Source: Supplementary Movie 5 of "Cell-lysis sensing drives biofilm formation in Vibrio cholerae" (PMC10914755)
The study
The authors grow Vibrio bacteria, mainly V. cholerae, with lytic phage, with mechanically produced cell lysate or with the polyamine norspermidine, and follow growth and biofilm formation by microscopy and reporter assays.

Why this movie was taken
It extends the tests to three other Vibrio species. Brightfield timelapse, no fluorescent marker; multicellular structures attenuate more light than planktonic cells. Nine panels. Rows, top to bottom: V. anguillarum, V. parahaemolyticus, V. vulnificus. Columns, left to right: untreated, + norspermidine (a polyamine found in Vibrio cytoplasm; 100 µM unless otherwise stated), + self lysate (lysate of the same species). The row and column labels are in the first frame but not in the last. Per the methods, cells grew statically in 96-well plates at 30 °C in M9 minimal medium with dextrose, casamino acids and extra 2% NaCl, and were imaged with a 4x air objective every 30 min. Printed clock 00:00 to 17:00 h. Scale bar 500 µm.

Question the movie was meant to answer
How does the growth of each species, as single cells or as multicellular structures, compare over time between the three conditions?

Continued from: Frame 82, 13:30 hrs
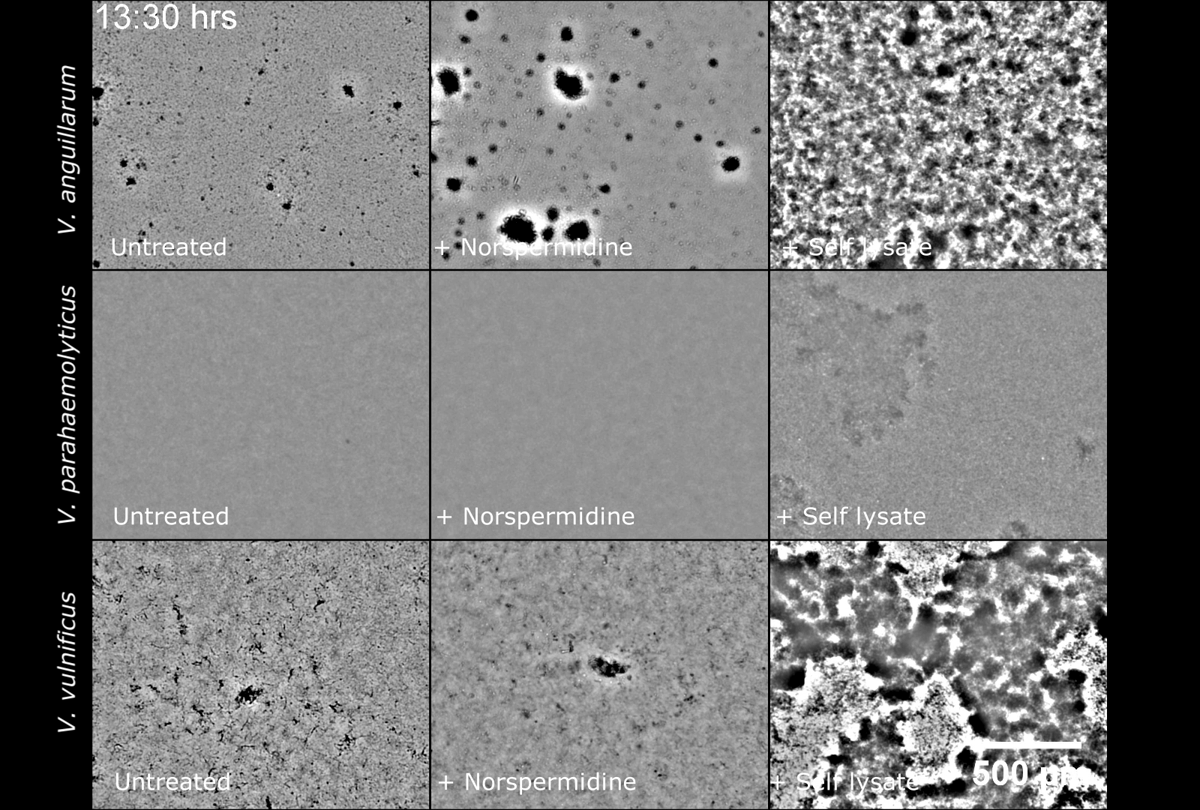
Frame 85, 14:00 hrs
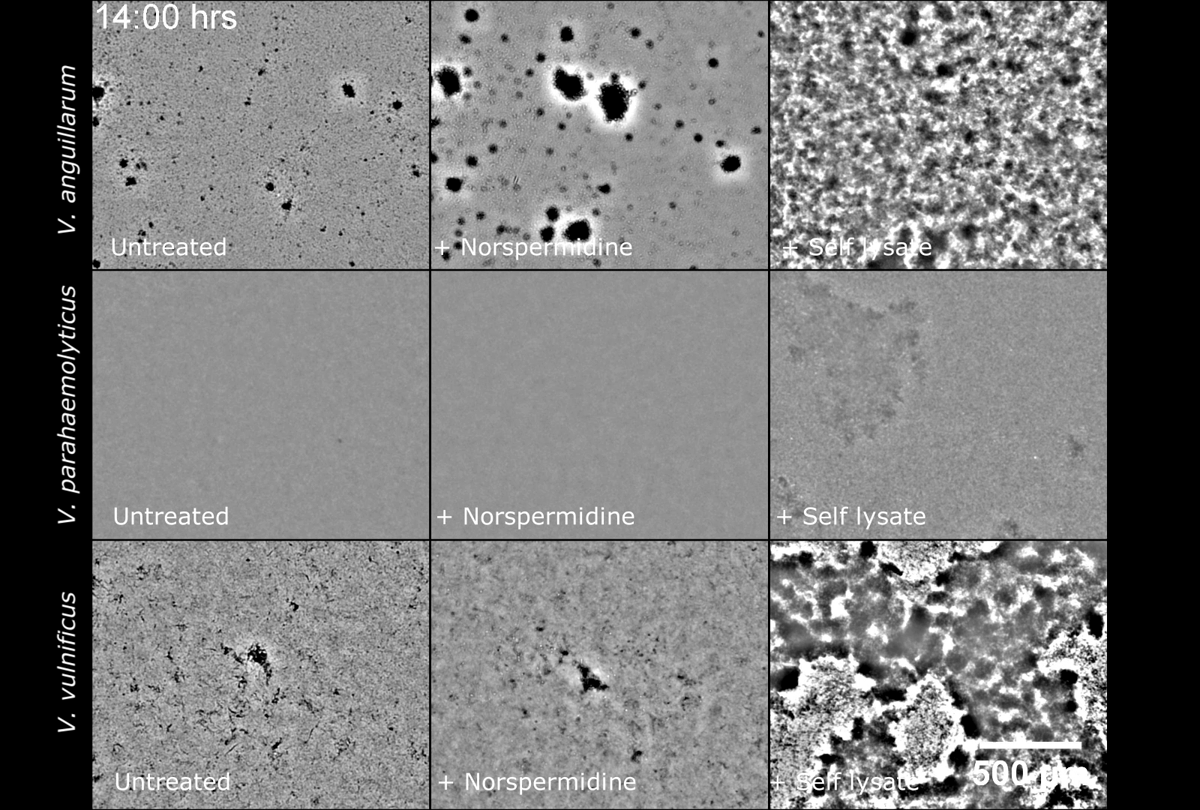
V. anguillarum with norspermidine now shows that its largest aggregate is loose. The mass of roughly 150 µm that had appeared by 13:30 is gone, and a similar, slightly larger one sits about 800 µm away beside another cluster. It is most likely the same mass, which supports the reading that it drifted in rather than grew there. Its neighbours stay put and keep enlarging, so attached microcolonies and free flocs probably coexist. That displacement says nothing about norspermidine promoting growth.

V. vulnificus without lysate behaves similarly: the clump in each well shifts about 100-200 µm and changes shape while surrounding threads rearrange. Adhesive but weakly anchored chains would do this, and untreated cells do it as readily as norspermidine-treated ones.

Lysate-treated V. vulnificus holds its bank and speckled ground nearly steady, so recolonization has slowed. V. parahaemolyticus barely changes apart from slight fading of its sheet; small shared shifts there and in V. vulnificus are stage movement. V. anguillarum with lysate loses a little more contrast without moving.

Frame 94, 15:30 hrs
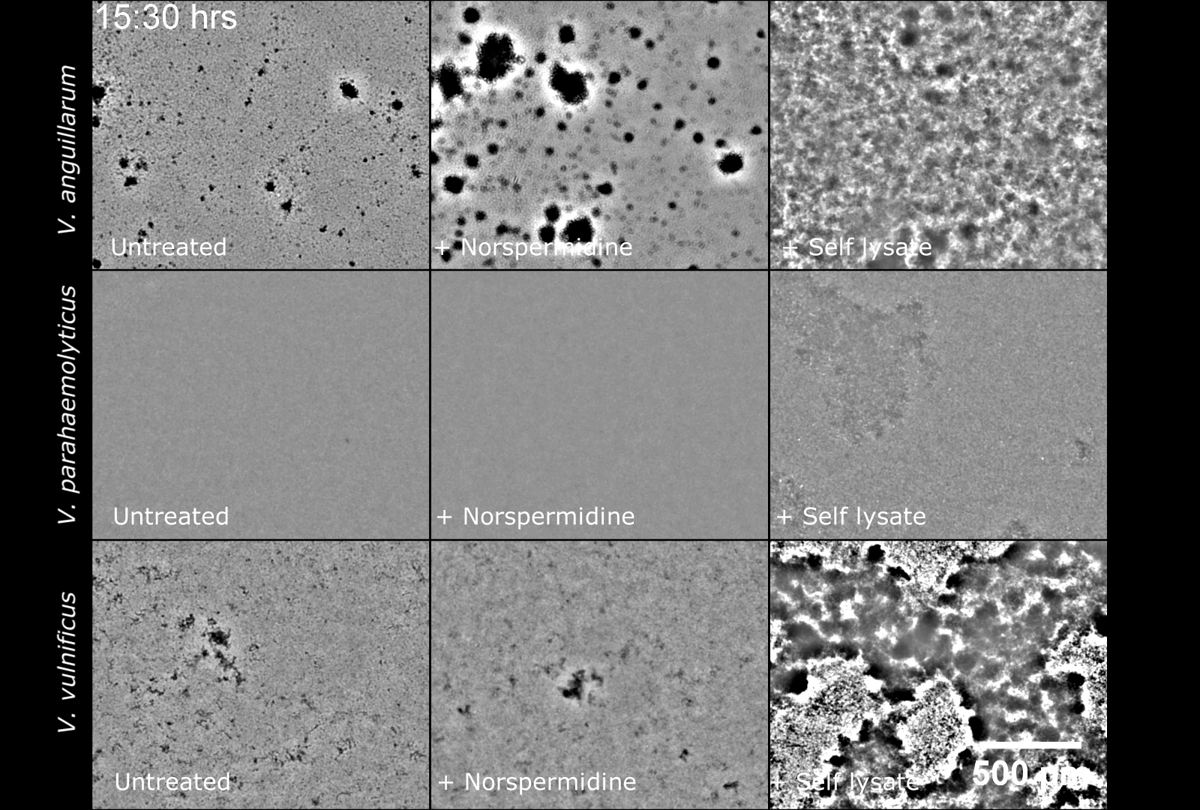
V. anguillarum with norspermidine keeps growing attached microcolonies: faint specks darken and become distinct where they sit, and clusters wider than 35 µm rise from about 35 to 47. The untreated well also gains small clusters, reaching a similar total, but adds hardly any of that size, so norspermidine may favour larger, compact clusters, although this field may also have begun with more particles. The mobile mass enlarges no faster than a fixed neighbour, so division could account for it. After lingering beside that cluster until 15:00 it lies roughly 600 µm away by 15:30, on the cluster's other side. Contact, if they touched at all, did not make them stick firmly.

V. anguillarum with lysate steadily loses contrast while every colony keeps its position. A particle present since time zero fades in parallel, so a thickening layer or denser culture above explains this better than cell release.

V. vulnificus without lysate lets its clumps drift; the untreated one loosens into a chain while the norspermidine one stays more compact. Its lysate-grown bank holds its shape, so that community is far more stable. V. parahaemolyticus only fades slightly further in its lysate sheet.

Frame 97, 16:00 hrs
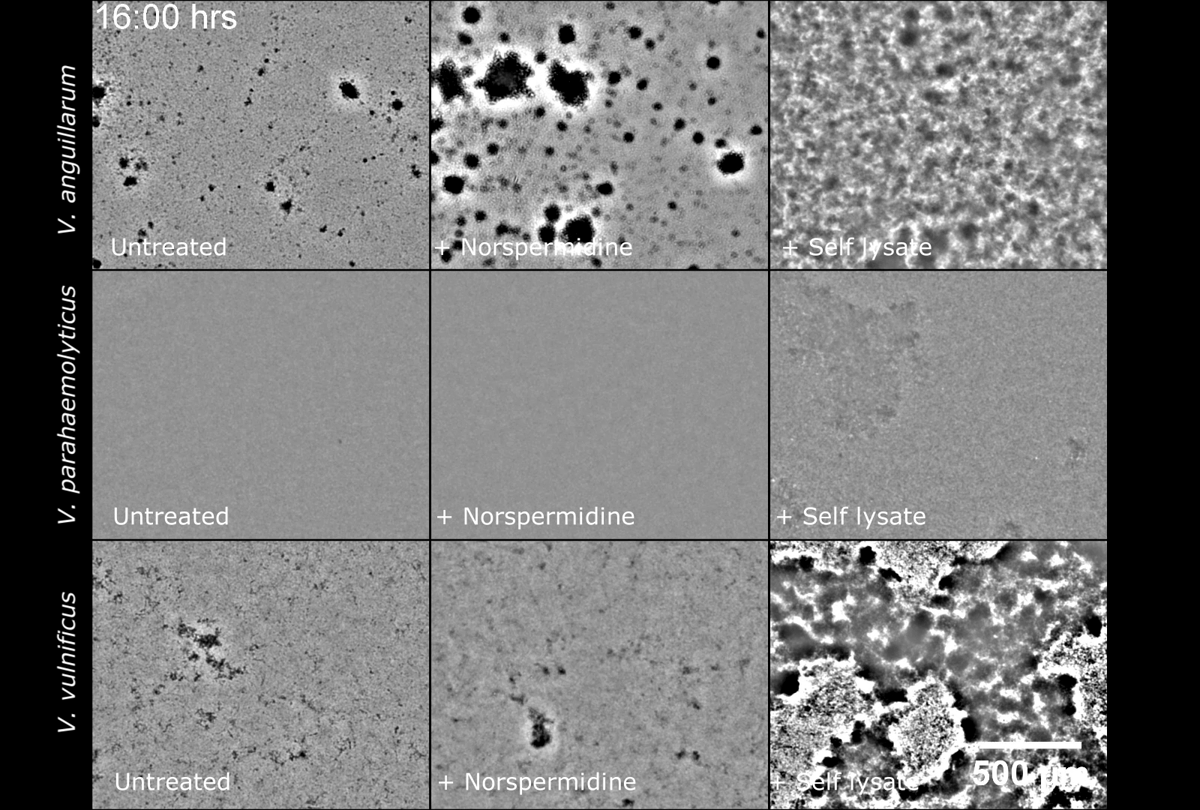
V. vulnificus without lysate keeps building flocs that hold together but barely hold on to the surface. In the norspermidine well, the clump travels roughly 280 µm in 30 minutes and lengthens slightly, trailing a tail with smaller pieces scattered beside it, so it is probably drifting and being reshaped rather than dividing. The untreated clump stays about where it was and keeps its chain-like form. In the lysate well, the bank keeps its outline apart from a small stage shift, so that community remains the firmly held one.

V. anguillarum with norspermidine carries its mobile mass about 100 µm back toward the fixed cluster. It now lies between two large clusters without clearly joining either, while attached microcolonies keep their places.

V. parahaemolyticus with lysate fades further: its sheet is now a faint outline with few distinct lobes. Particles fixed in the untreated well no longer lose contrast, so real thinning, cell release or infilling of the sheet becomes more plausible. V. anguillarum with lysate barely changes.

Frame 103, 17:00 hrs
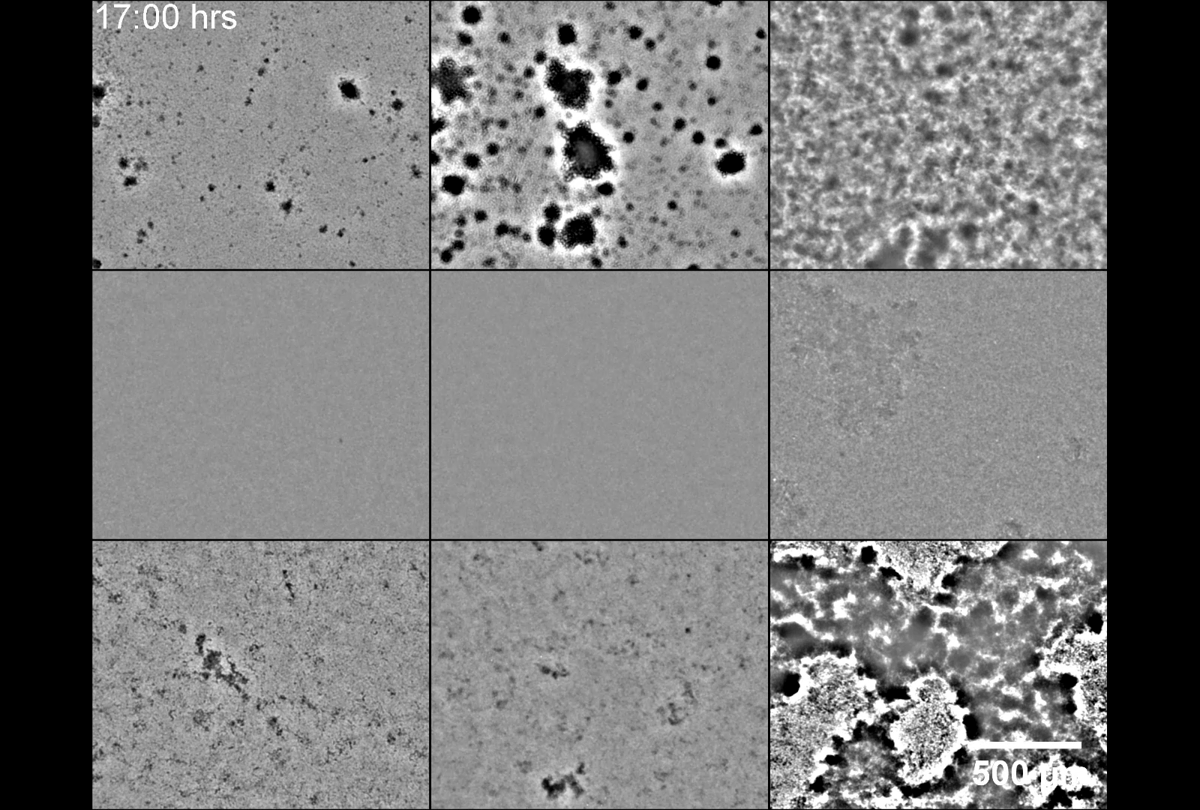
V. anguillarum with lysate ends as a fixed, continuous community: its colonies and gaps sit exactly where they were at 15:30, and its contrast has levelled off. There is no tearing, peeling or collapse, so this species built the most firmly attached of the three lysate communities.

With norspermidine, attached V. anguillarum microcolonies stay put and keep enlarging while the mobile mass shifts about 500 µm, mostly by 16:30, slipping past its neighbours again without joining them. About 60 clusters there exceed 35 µm, against fewer than 20 in the untreated well, which is populated but mostly by smaller ones. That is consistent with norspermidine promoting larger clusters in this species.

V. vulnificus without lysate keeps reshaping loose flocs: the untreated clump stretches into a looser chain, and the norspermidine clump drifts about 280 µm further, while the lysate-grown bank holds. V. parahaemolyticus retains only a faint lysate sheet. Lysate therefore gave the most extensive multicellular growth in all three species, with different staying power; norspermidine gave no clear clustering advantage in the latter two.

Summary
Each Vibrio culture can grow as dispersed cells or as a multicellular community held together by matrix or other adhesive contacts; self lysate shifted that balance most. V. parahaemolyticus began forming specks at about 02:00-02:30 with or without lysate, but only lysate turned them into clumps (04:00-05:00) and a sheet (07:00). V. vulnificus made threads from 03:30 and gathered them into dense banks by 06:30. From about 08:00 to 12:00 its bank slid as a connected layer, at up to about 100 µm per 30 minutes, toward a smaller community, then stopped. V. anguillarum lagged, with lysate specks multiplying from about 06:30, then filled its field with stationary clusters by 12:00.

Rearrangements too fast for division show that clumps moved, stuck and sometimes broke. Without lysate, V. parahaemolyticus stayed free of large clumps and V. vulnificus made loose threads and drifting flocs. Untreated V. anguillarum was not empty: it gained hundreds of fine specks by 11:00 and small clusters later.

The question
The movie answers partly: clearly for multicellular growth, poorly for single cells, because the display evens out each field's brightness and hides uniform turbidity. Lysate gave the most extensive structures in all three species (06:30 for V. parahaemolyticus and V. vulnificus; 09:00 and 12:00 for V. anguillarum). Norspermidine was species-dependent: V. anguillarum built fewer specks than untreated at 09:00 but larger, compact clusters, and by 17:00 about 60 exceeded 35 µm against fewer than 20 untreated. V. parahaemolyticus built no clumps, and V. vulnificus gained no advantage and looked sparser than untreated at 09:00 and 12:00, though differing focus may hide small clusters. Each condition is one field, so starting particles, drift and replicate variation remain unresolved, as does which lysate component acts. In the companion V. cholerae movie, lysates of several Vibrio species gave clusters but A. fischeri, P. aeruginosa and E. coli lysates did not, which argues against nutrients alone there. Peptidoglycan fragments also trigger V. cholerae biofilms (PMC11726461), so norspermidine need not be the only signal.

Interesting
1. V. anguillarum makes separate, compact, rounded clusters with norspermidine but a dense, irregular field with lysate (12:00). Norspermidine may reproduce only part of the lysate response. The difference is clear here; the cause is uncertain. Fractionated or polyamine-depleted lysate, norspermidine doses and mutants lacking any NspS/MbaA homologues could test it.

2. V. vulnificus with lysate slides its mat across the surface (08:00-12:00), least on the side that seems best anchored, then the exposed ground becomes densely speckled (12:00-13:30) and stays so at 17:00. This could let a community spread while reopening space. I am confident of the movement, less of its driving force or of recolonization by division. Faster, higher-magnification imaging with mixed fluorescent strains, matrix stains and tracer beads would separate contraction from flow, and growth from settling.

3. Two lysate communities fade without moving. In V. anguillarum (13:00-15:30) a particle present from the start fades in step, so thickening biomass or culture above the layer probably hides it. In V. parahaemolyticus the sheet and a fixed speck in the untreated well both fade until about 14:00, after which the sheet alone keeps fading, so some real thinning or infilling is plausible late. My confidence is moderate. Confocal imaging with inert beads, before and after gently removing planktonic cells, would tell.

